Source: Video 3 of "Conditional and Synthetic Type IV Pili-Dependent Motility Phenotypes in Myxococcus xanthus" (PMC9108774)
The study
The authors study the soil bacterium Myxococcus xanthus, which has two systems for moving on surfaces: social (S) motility, driven by extension and retraction of type IV pili, and adventurous (A) motility, which uses a separate motor. They compare a parent strain with mutants lacking particular genes, at different temperatures.

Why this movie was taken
It shows the parent strain, DK1217 (aglB1), at 24°C, as the reference for the mutants. This strain lacks A-motility, so only the pili-based system is available. Cells were grown in liquid at 24°C, washed, spotted on a 0.5% (soft) agar pad of CTT medium with 2 mM CaCl2, and filmed with a 60x oil objective. Single panel, greyscale transmitted light, no fluorescent marker; individual rod-shaped cells are visible. Frames are about 20 s apart; the caption gives about 1 h, and the printed clock runs from about 18 s to nearly 56 min. Scale bar 50 µm.

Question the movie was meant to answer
At 24°C on soft agar, do cells of this strain change position over the recording, and if so, how many and in what manner?

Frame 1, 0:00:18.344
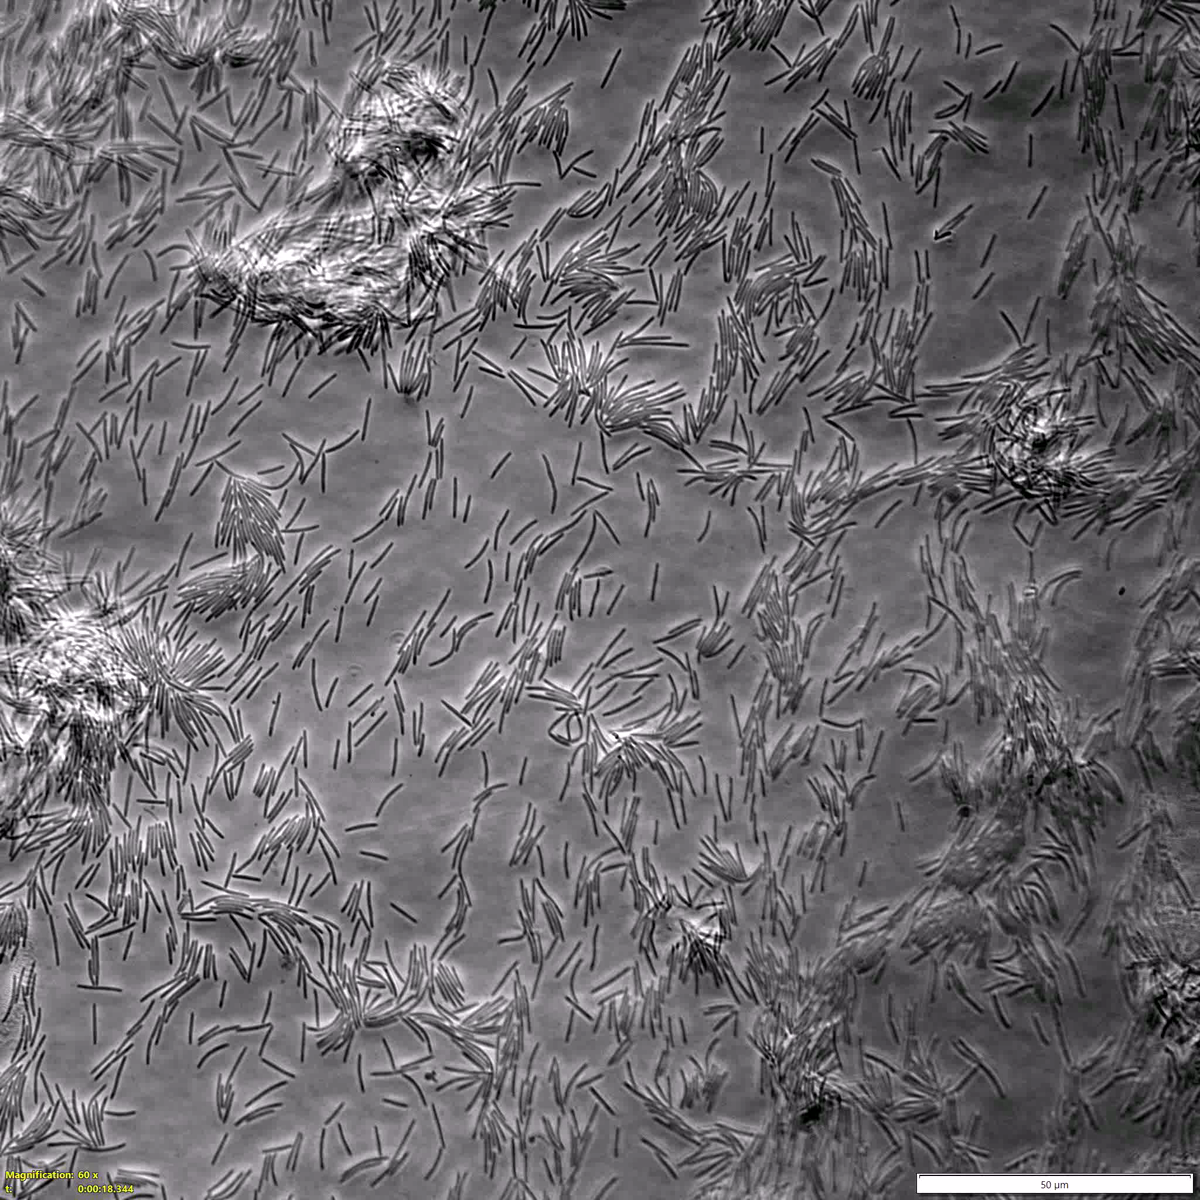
These Myxococcus xanthus cells have only one engine left to move with. The aglB1 mutation disables A-motility, the system that lets lone cells glide, so any active travel should depend on type IV pili. In other work, these fibres extend from the leading pole, stick to exopolysaccharide on neighbouring cells or on the surface, and retract by the PilT ATPase, hauling the cell forward. Pili and their assembly machinery can switch poles, which reverses the cell's direction. Because exopolysaccharide both anchors and triggers retraction, S-motility usually works best among cells within about a pilus length of each other, and on soft, moist agar like this; isolated cells usually do not move by it on agar [PMC3158785]. The recording tests whether that engine works at 24°C, setting the standard for the mutants.

At the start, the population offers cells in several social settings. Many rods, roughly 5–7 µm long, lie singly or in pairs, though rarely more than a few micrometres from the next cell; others align side by side in single-layered rafts and fans, and some pile into thick, bright clumps where cells overlap out of focus. Such grouping suggests cohesive cells, probably through pili and exopolysaccharide, but clumping in liquid or settling as the drop dried could also produce it. One frame cannot reveal movement, so the test is whether grouped and loosely scattered cells shift independently of their neighbours.

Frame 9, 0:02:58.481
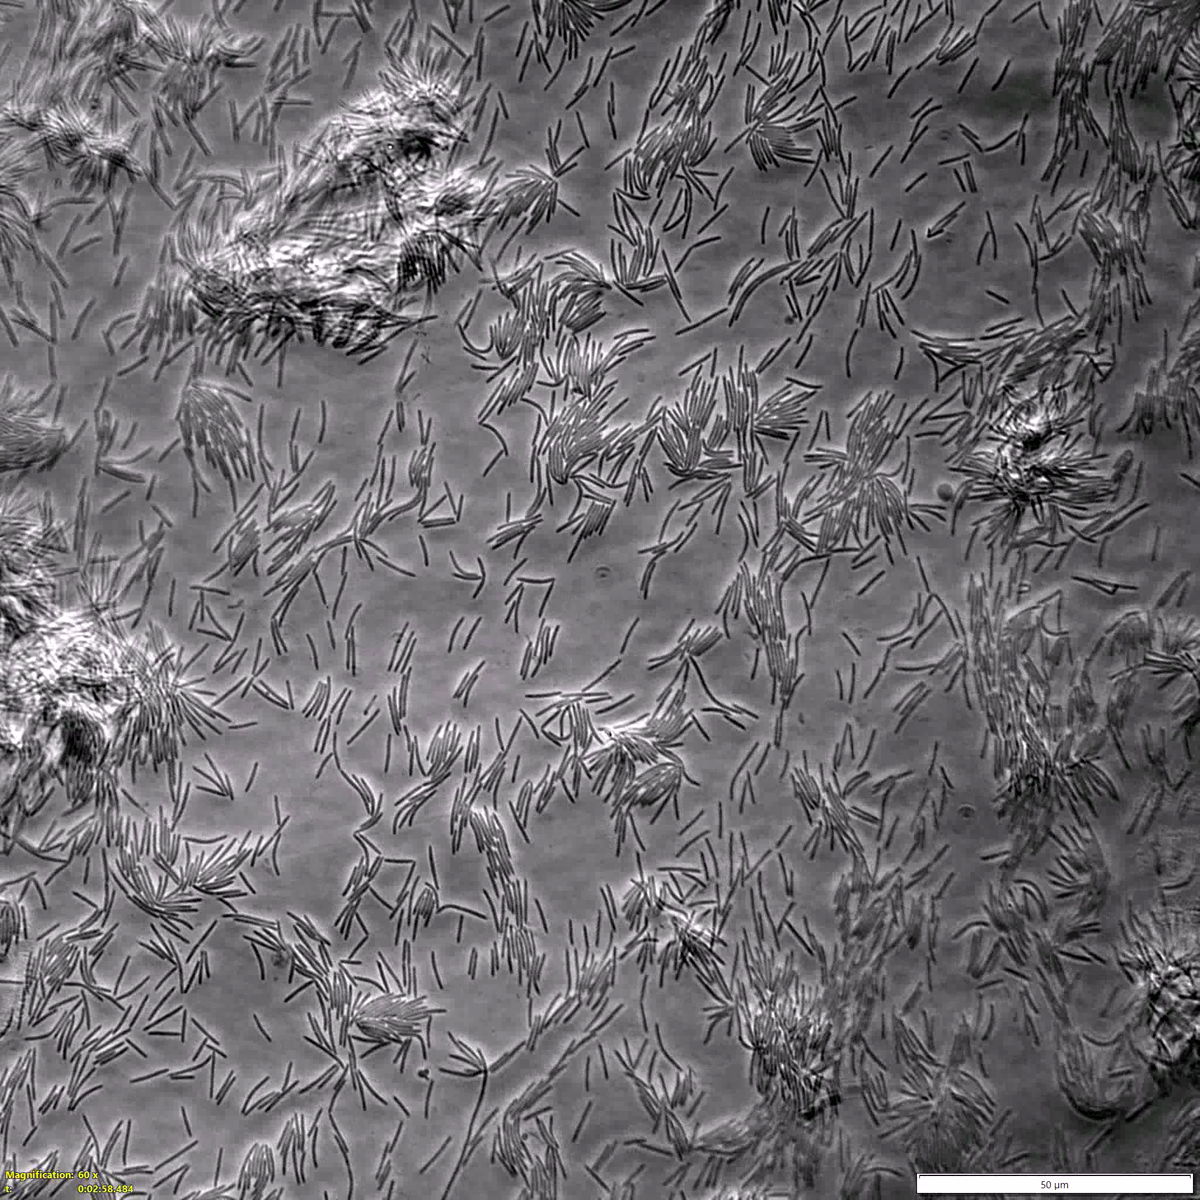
The pili-based engine works at 24°C, and it moves much of the population within under three minutes. The wedge-shaped raft below the large upper clump first stretches toward a neighbouring raft, then pulls free and ends up about 15–20 µm closer to the clump's left edge, roughly 6–7 µm/min net. The neighbouring raft moves off at a wide angle to it, away from the left-edge clump, and breaks into smaller bundles. Elsewhere loose cells gather into new fans and star-shaped groups, while the ground beneath the clump thins out.

Different directions around clumps that stay in place argue against stage drift or a common flow, and growth is far too slow. Probably pili from many cells grip exopolysaccharide on neighbours and retract together, so rafts hold together until opposing pulls part them. The thick clumps stay put, though cells at their edges rearrange, perhaps because their pulls cancel. Scattered cells also change arrangement, but I can't follow individuals well enough to say they travel without neighbours.

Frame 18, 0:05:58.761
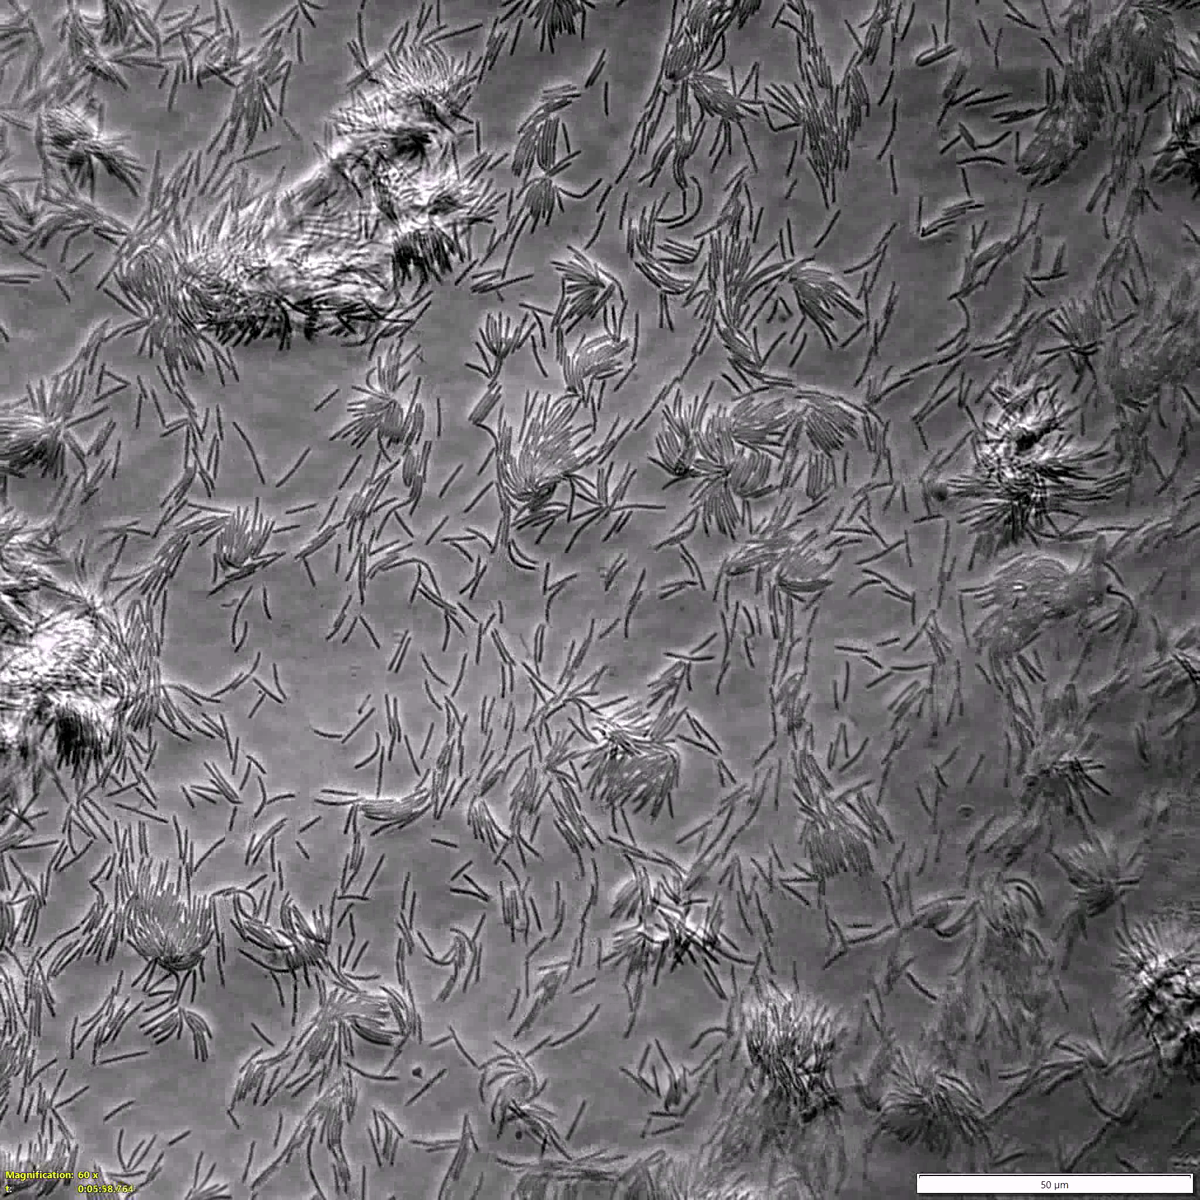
The pili-driven cells are now gathering into fewer, tighter rafts. Left of the right-hand clump, a star-shaped raft sheds a lower bundle toward its other side. The rest draws into a compact fan, shifts about 10 µm toward the neighbouring raft, and joins it in one curved sheet. Below that clump, a long column of loosely parallel cells shortens into a rounded raft, and new fans gather near the other clumps. Above it, a thin chain of cells stretches for a minute or so, then comes apart.

Probably retracting pili act like cohesion, pulling neighbours together until rafts round up, while weakly linked chains break under opposing pulls. Side-by-side adhesion or capillary forces could help, but pulls in such different directions fit cell-generated force better.

One sparsely surrounded cell above the clump stays in place for the whole three minutes while most cells around it rearrange. S-motility's need for close partners could explain that, but so could a cell that is stuck or inactive.

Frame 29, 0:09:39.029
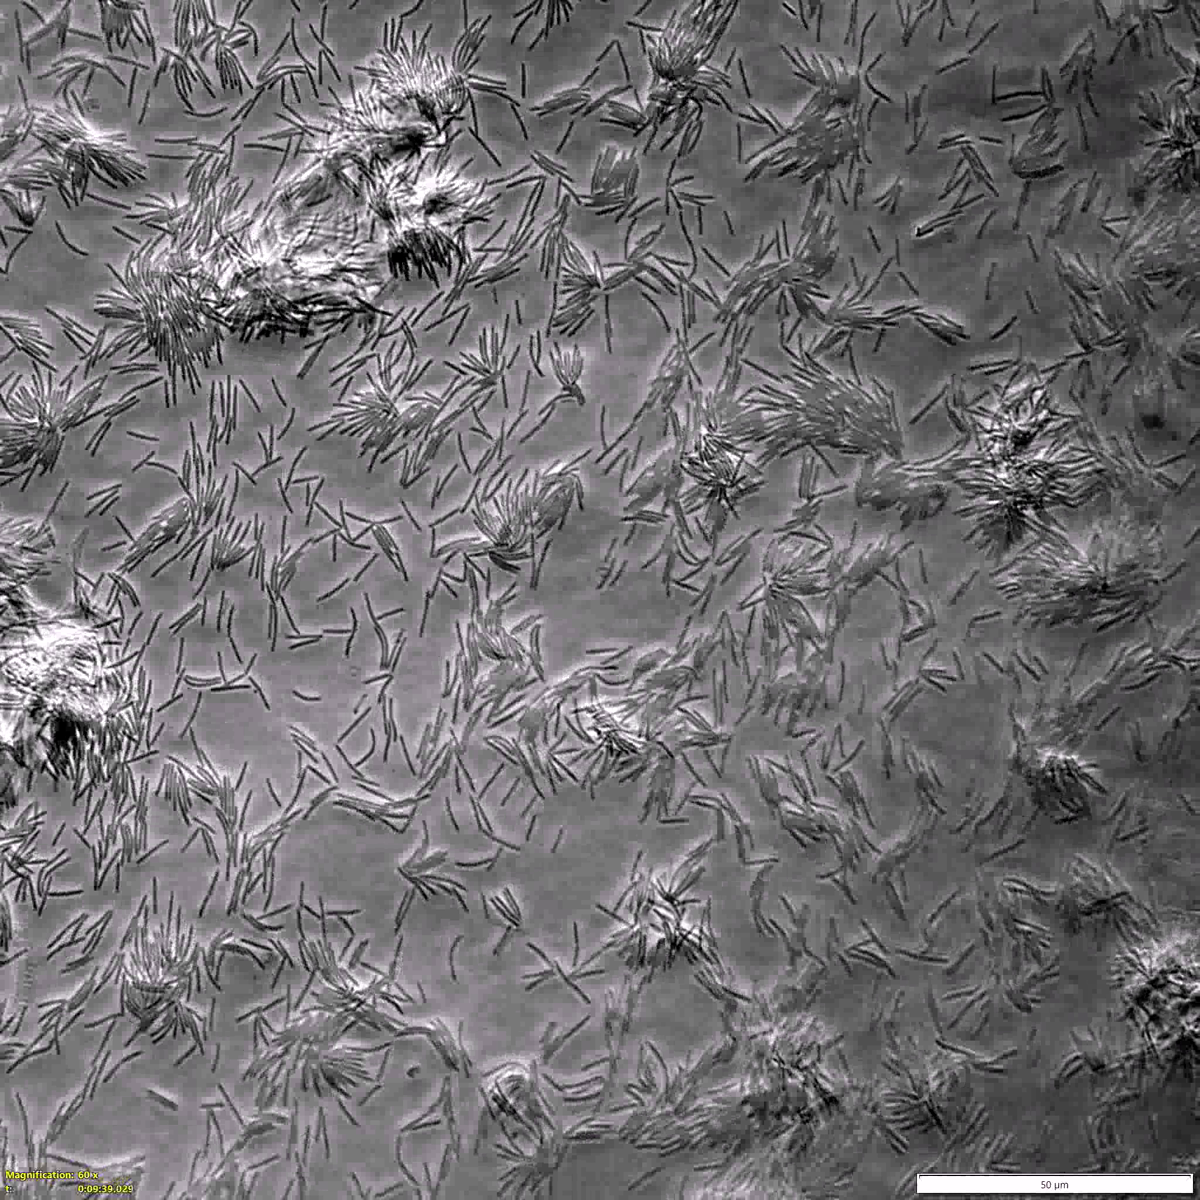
Contact between rafts now forms and breaks within minutes, so the pili-driven population keeps exchanging cells. The curved sheet left of the right-hand clump first takes in cells from a stream above, bending into an S. That stream then parts from the sheet and draws back the other way. The sheet's far side spreads into a broad fan, whose tip meets a bundle at the clump's edge, while its near side tightens into a star of overlapping cells. A neighbouring raft stretches diagonally, then compacts about 10 µm from its start.

Stretching, parting and recoil suggest tension, probably from pili retracting on opposite sides until the weakest contacts fail. Pole-switching reversals could also turn streams back, but I can't see polarity.

The sparsely surrounded cell above the clump still stays nearly in place, even as others approach and leave, so the arrival of partners is not enough to set it going; it may simply be stuck or inactive.

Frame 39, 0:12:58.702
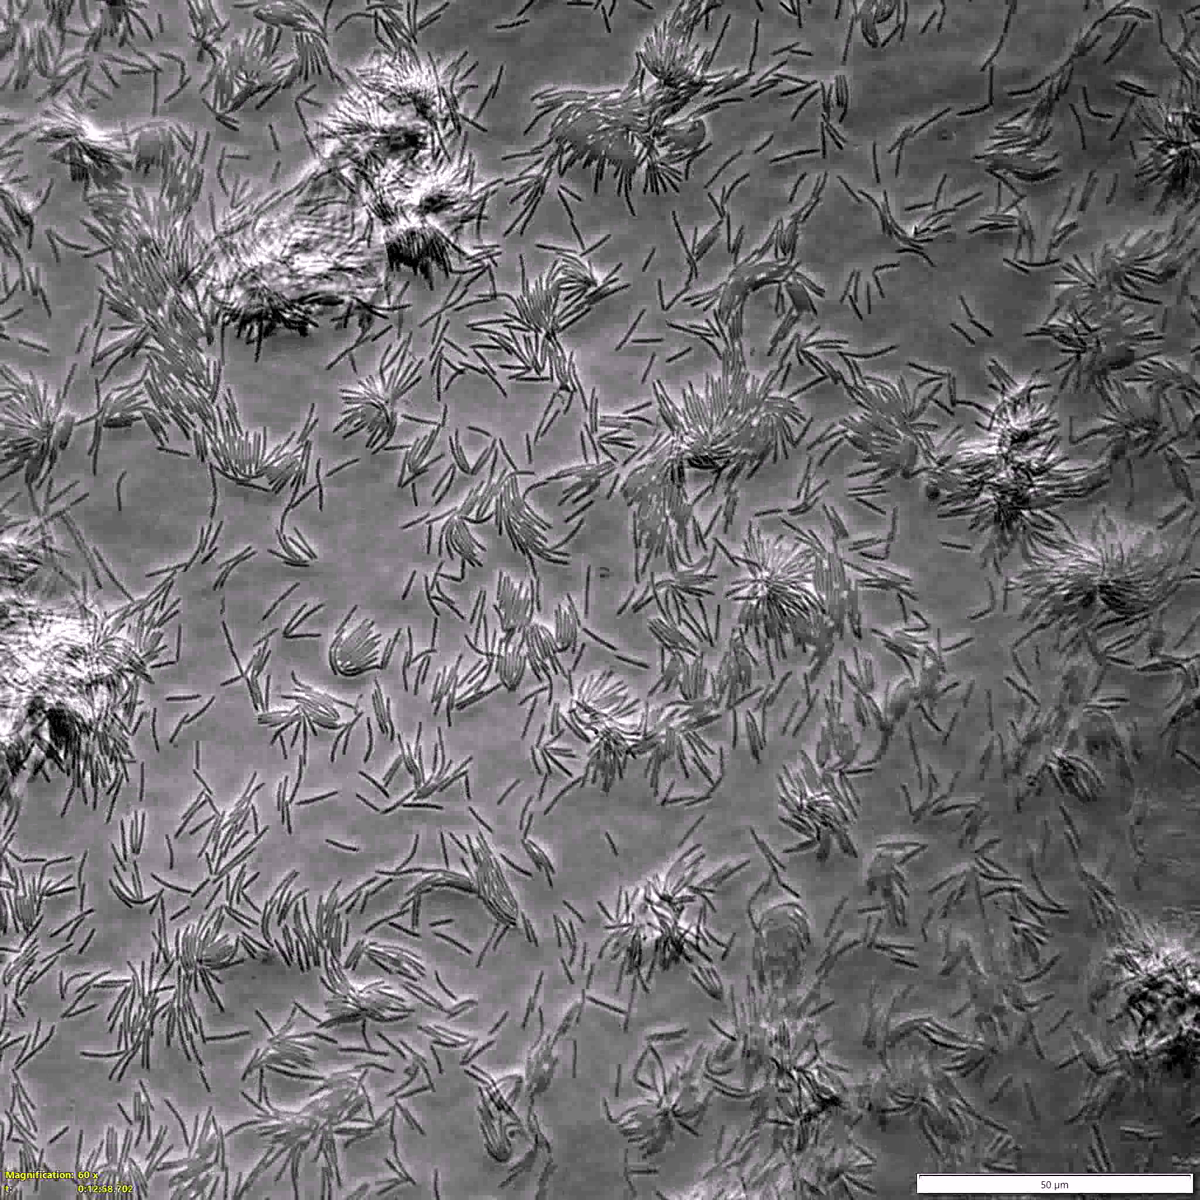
The pili-driven cells keep regrouping around a few persistent hubs, where many rods converge by one pole. The broad sheet left of the right-hand clump tears within about the first minute and a half: one part draws back toward the clump as a compact fan, while the star on the other side holds nearly still. That star then grows as cells from the arched stream above link up with it. The star below it also stays centred while its rim becomes denser. Beside the large upper clump, the edge fan gives way to a long stream reaching away from it.

Overlapping cells at a hub probably offer many pilus contacts and plenty of exopolysaccharide, so opposing pulls balance there while outer cells come and go. In other work, M. xanthus on plastic gathers radially around an exopolysaccharide core, even in groups of four or five cells [PMC3158785]. Stronger adhesion to the agar could also hold the hubs in place. A small, loosely surrounded fan barely shifts, even as a stream extends to within about a cell length of it near the end, so staying put does not require a thick pile.

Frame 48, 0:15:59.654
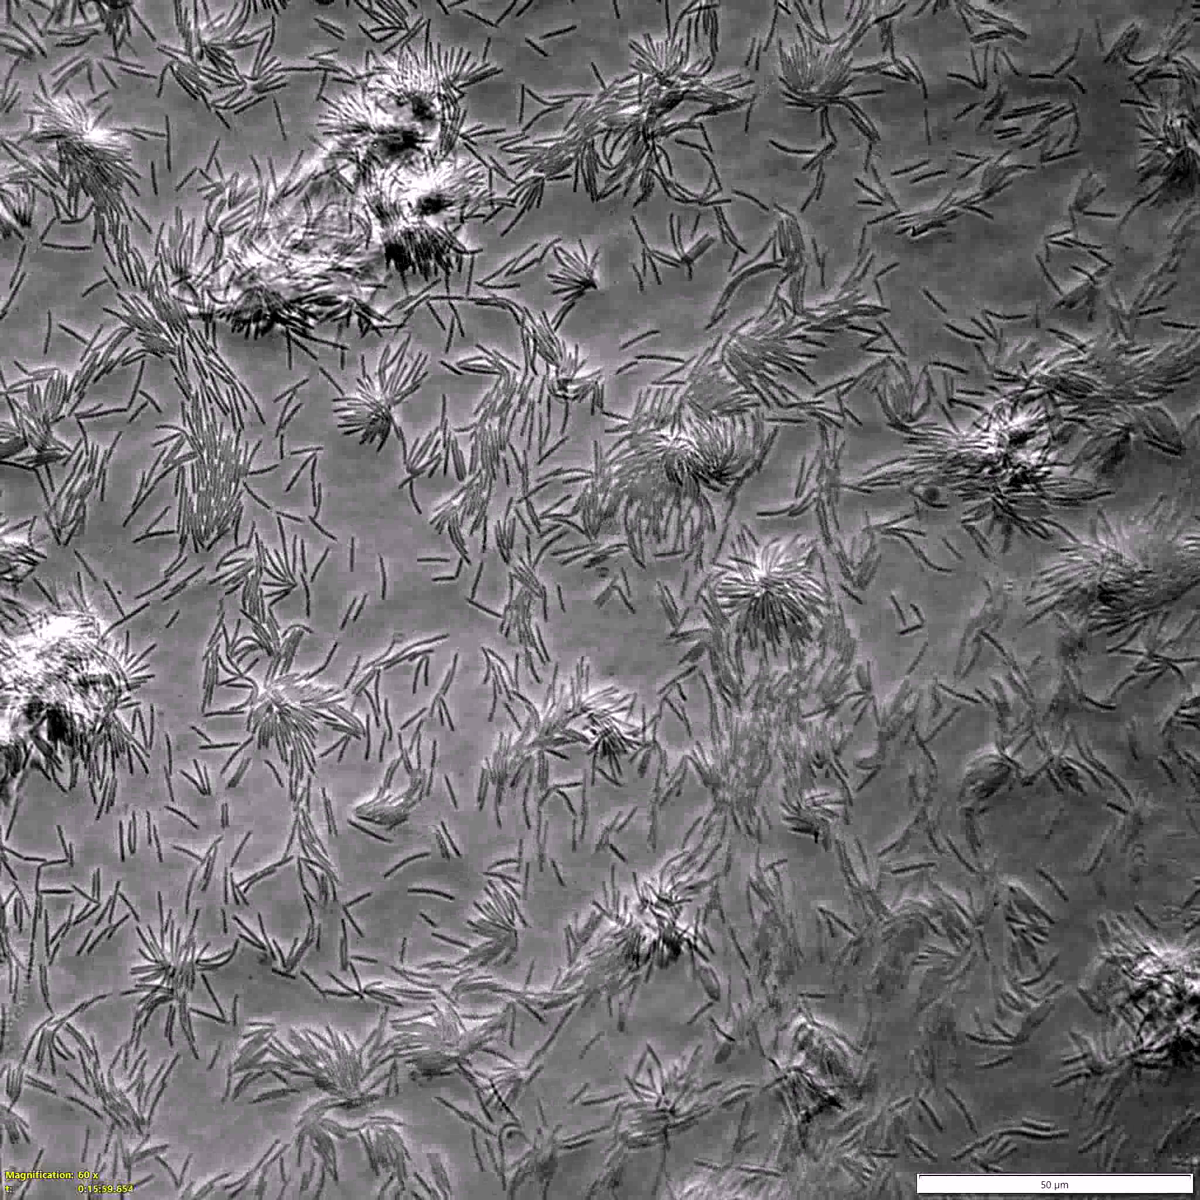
The pili-driven cells now show how quickly a hub can form. To the right of the left-edge clump, a compact fan moves about 8 µm toward a loose neighbouring fan over the first minute. By the end of that minute the two have become one star, which then stays in place for about two minutes while its rim rearranges. That pace is similar to the earlier net raft speed, so the merger needs no special burst; it fits many pili retracting together, though capillary pull could help close the last gap.

Between hubs, cells draw out into streams. Below the large upper clump, the curved end of the stream opens into a long column, while the right-hand clump gains broad arms. The star centred between the clumps tightens as neighbouring cells spread into a loose band below it. Probably pulls from opposite ends align these streams, but reversals could contribute. The small fan under the upper clump reorients its outer cells yet barely shifts, so anchored groups remain active.

